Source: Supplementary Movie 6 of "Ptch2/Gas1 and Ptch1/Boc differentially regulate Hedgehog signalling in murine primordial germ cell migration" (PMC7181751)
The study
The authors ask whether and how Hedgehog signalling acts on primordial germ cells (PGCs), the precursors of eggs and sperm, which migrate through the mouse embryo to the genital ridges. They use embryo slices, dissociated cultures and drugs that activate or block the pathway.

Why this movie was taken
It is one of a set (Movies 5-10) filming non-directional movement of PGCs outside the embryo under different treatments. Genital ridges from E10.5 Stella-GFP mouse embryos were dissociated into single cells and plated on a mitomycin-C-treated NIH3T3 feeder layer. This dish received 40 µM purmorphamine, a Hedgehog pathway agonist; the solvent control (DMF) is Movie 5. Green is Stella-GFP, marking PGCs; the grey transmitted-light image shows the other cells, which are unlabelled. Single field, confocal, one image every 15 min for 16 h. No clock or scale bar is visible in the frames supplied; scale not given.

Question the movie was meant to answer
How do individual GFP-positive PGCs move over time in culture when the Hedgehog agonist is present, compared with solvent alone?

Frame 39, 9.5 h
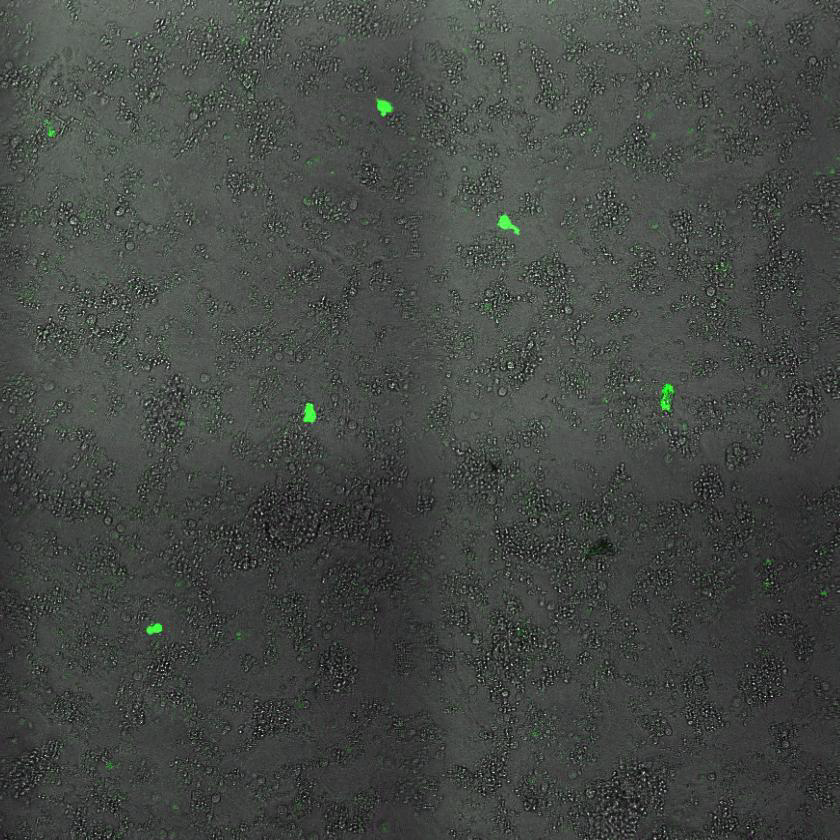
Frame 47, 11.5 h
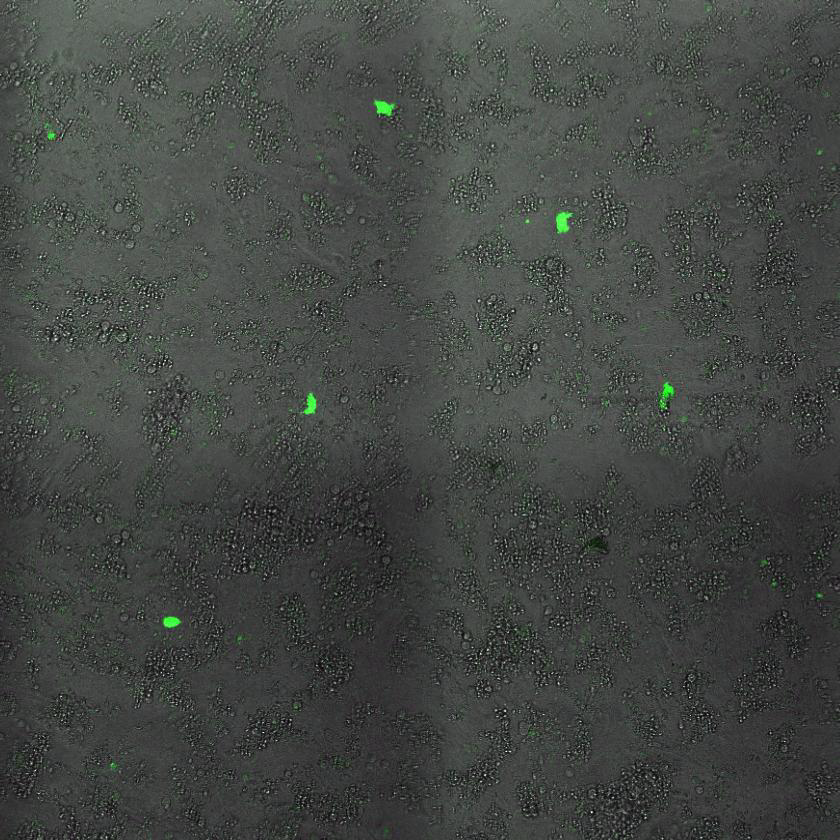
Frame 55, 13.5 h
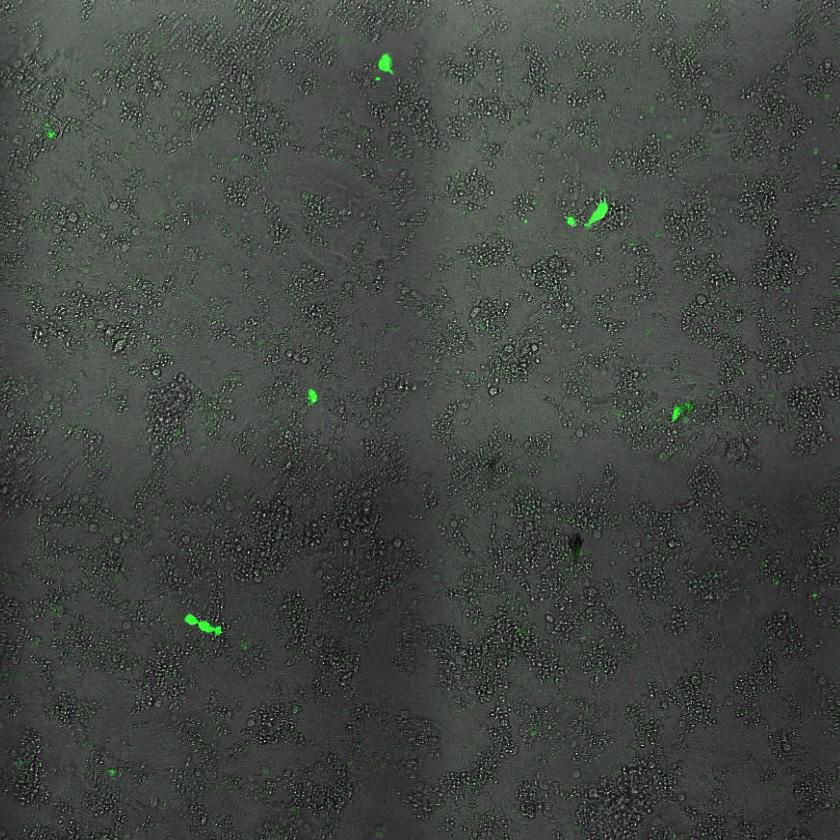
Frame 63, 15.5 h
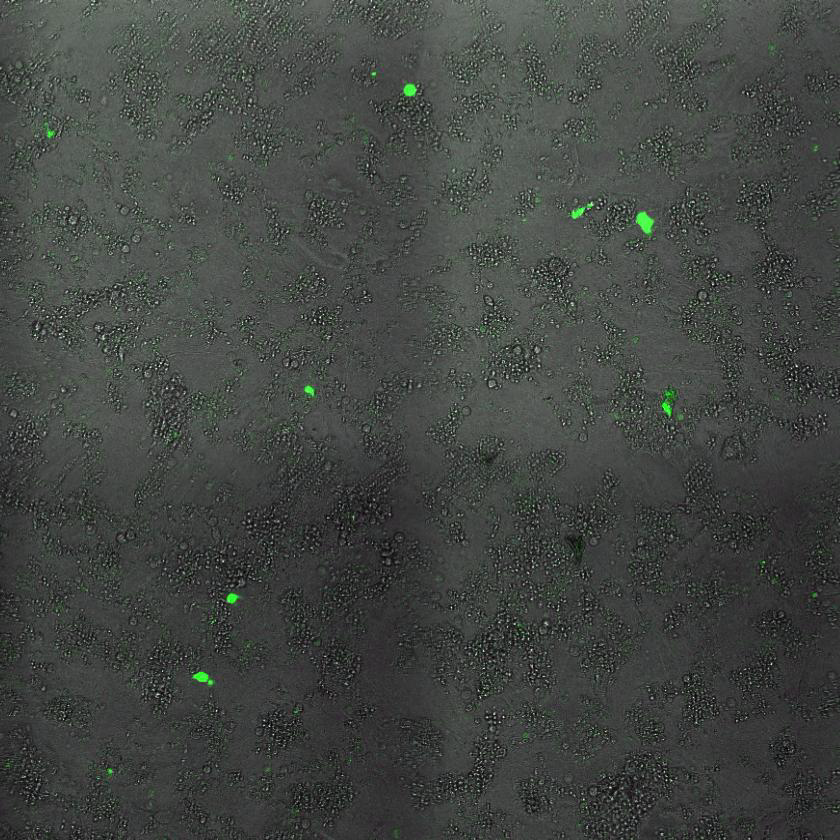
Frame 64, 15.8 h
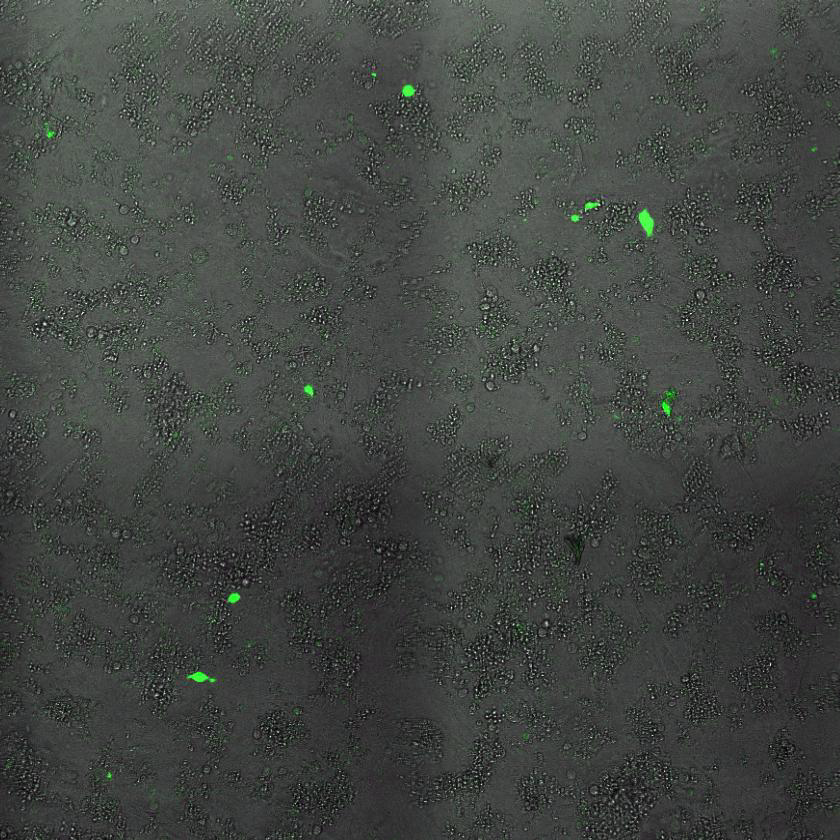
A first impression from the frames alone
A crawling germ cell sheds a large lobe that later extends its own process. Frames: a trailing lobe is evident by 12.2 h and pinches off from 12.8 h. A thread still joins it at 13.0 h and is gone by 13.2 h. The larger body moves on while the piece stays almost still, then puts out a thin process from 14.0 h and creeps slightly. Established: moving cells can tear off rear cytoplasm, C. elegans PGCs actively shed lobes, and cytoplasts can keep crawling. Inference: a mouse PGC may shed a motile, possibly anucleate piece when a well-anchored rear meets strong contraction. An unequal division, early apoptosis or toxicity at 40 µM drug are the main rivals. The background does not mention shedding.

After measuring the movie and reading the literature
Crawling mouse germ cell leaves behind active piece
One crawling mouse germ cell in culture pinched off a bright rear body that stayed near a clump of other cells and put out its own process, but without a DNA label the movie cannot say whether it is a nucleus-free fragment or a late-separating sister cell.

Primordial germ cells crawl to the future gonad, and these movies were made to measure how fast isolated ones wander. One cell in the agonist dish does something tracking would miss: it parts from a trailing body and walks away. The test that would name that body, a DNA label, does not exist here.

The event is real, once, in one cell. At 12.25 h the cell is a single object with a rear lobe; by 12.75 h there are two bodies, at 13.0 h a thread joins them, and at 13.25 h no thread is visible. Summed area matches before and after (372-416 against 360-408 px), no frames are spliced, and a fixed green dot shows no drift. The larger body then travels about 48 px. The piece barely moves, stays bright, and from about 14 h sends out a process. The same cell and one neighbour also lost tiny dots.

Two readings stand almost level. Shedding of a rear lobe (48%) fits the trailing position, the stretched thread, and the lack of rounding or a dumbbell over the preceding four hours. Late parting of sister cells (42%) is the strong rival. In this same movie another PGC becomes two balls near 9 h, looks like one object for hours, then separates near 13.5 h at an area ratio of 0.58. Pairs in the Shh-N and cyclopamine dishes part and come back together. The cell itself was round, then notched, at 5.3-6 h, possibly a division seen end-on. Against that, at 7.5 h it was a disc the size of one PGC, and its first split ratio, 0.18-0.28, is lower than in the pairs. But the ratio later rises to 0.42-0.52 and the piece covers as much area as ordinary sister cells, so "lobe" already assumes too much. Apoptosis is unlikely: both parts stay active.

None of five other culture movies gave a confirmed large unequal piece; one flagged split in the tomatidine dish is unresolved. With few cells each, drug dependence is untested.

The paper plots only speed and distance, and in review the authors set morphology aside. The nearest paper opened shows blebbing mouse germ cells. From abstracts, lobe loss is known in worm PGCs, active nucleus-free pieces in leukocytes, and incomplete cytokinesis across germ lines.

A DNA label with one- to two-minute z-stacks would decide: chromatin in the piece means sister cell; none means shed cytoplasm.

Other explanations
1. Late separation of sister cells after an earlier division, about 42%. FOR: the bottom-left cell of this movie looks like two balls at frames 36-38, one object at 42-48, and separates at about 55-57, at an area ratio of 0.58 (132/228), so a sister pair can look single and part unequally. Two pairs, in Movies 7 and 8, part and come back together. The cell in question is round at frames 22-24 and notched at 25, possibly a division seen end-on. The piece behaves like a small live cell. AGAINST: no clear dumbbell; single-PGC size at frame 31; five flagged separations in Movies 7, 8 and 10 have ratios 0.73-0.98, and one more (124/132) was not viewed. Spreading distorts ratios.
2. Apoptosis or drug toxicity, about 7%. AGAINST: the body keeps crawling, both parts stay bright, the piece extends, no burst of fragments; the paper reports no general toxicity. No caspase test exists.
3. Tether persisting below detection, or a second PGC previously above or below, about 3%. A faint tether would be lost in compression; matching area and a continuous neck argue against a newcomer.
4. Drift, splice or display artefact: excluded.

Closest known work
Nearest opened: PMC13226715 (opened, keyword passages only): Stella-ECFP mouse germ cells in cultured gonads bleb, peaking near E12.5+2 d. Same: mouse germ cells, related reporter, live imaging. Differs: blebs over 2 µm high; passages read describe no large shed active piece. Left as new: one E10.5 PGC parting from a large piece that forms a process. Its reference list cites Levy 2024, motility against intercellular bridges in mouse cysts (title only, not opened), close to the sister-cell rival.
PMC9536838 (not opened, abstract): C. elegans PGC lobes are cannibalised by neighbours. Same: large lobe lost. Differs: programmed and eaten.
PMC9669650 (not opened, abstract): incomplete cytokinesis is near-universal in animal germ lines; supports the rival.
PMC4552846 (not opened, abstract): needle-cut anucleate pieces of Dictyostelium and leukocytes bleb. Same: active enucleate pieces. Differs: cut.
PMC13419584 (not opened, abstract): motile nucleus-free neutrophil pieces. PMC11042361 (not opened, abstract): tumour cells shed nucleus-free fragments in narrow channels. Same: large fragments. Differs: cell type, confinement.
PMC8682768 (opened by keyword): mouse PGC migration; no match for fragment, bleb, protrusion or trailing.

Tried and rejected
The split detector over six movies finds the visible case (frame 54, 88 against 356 px) but also flags flickering processes and clustered debris; those checked by eye were discounted. Movie 9 flags are thin processes or tiny spots. Movie 7 flags at frames 55-60 are processes. Movie 10 frame 11 remains unresolved. No nucleus could be read inside either part, and compression blocks hide any tether after frame 53. A first script failed on a missing module.

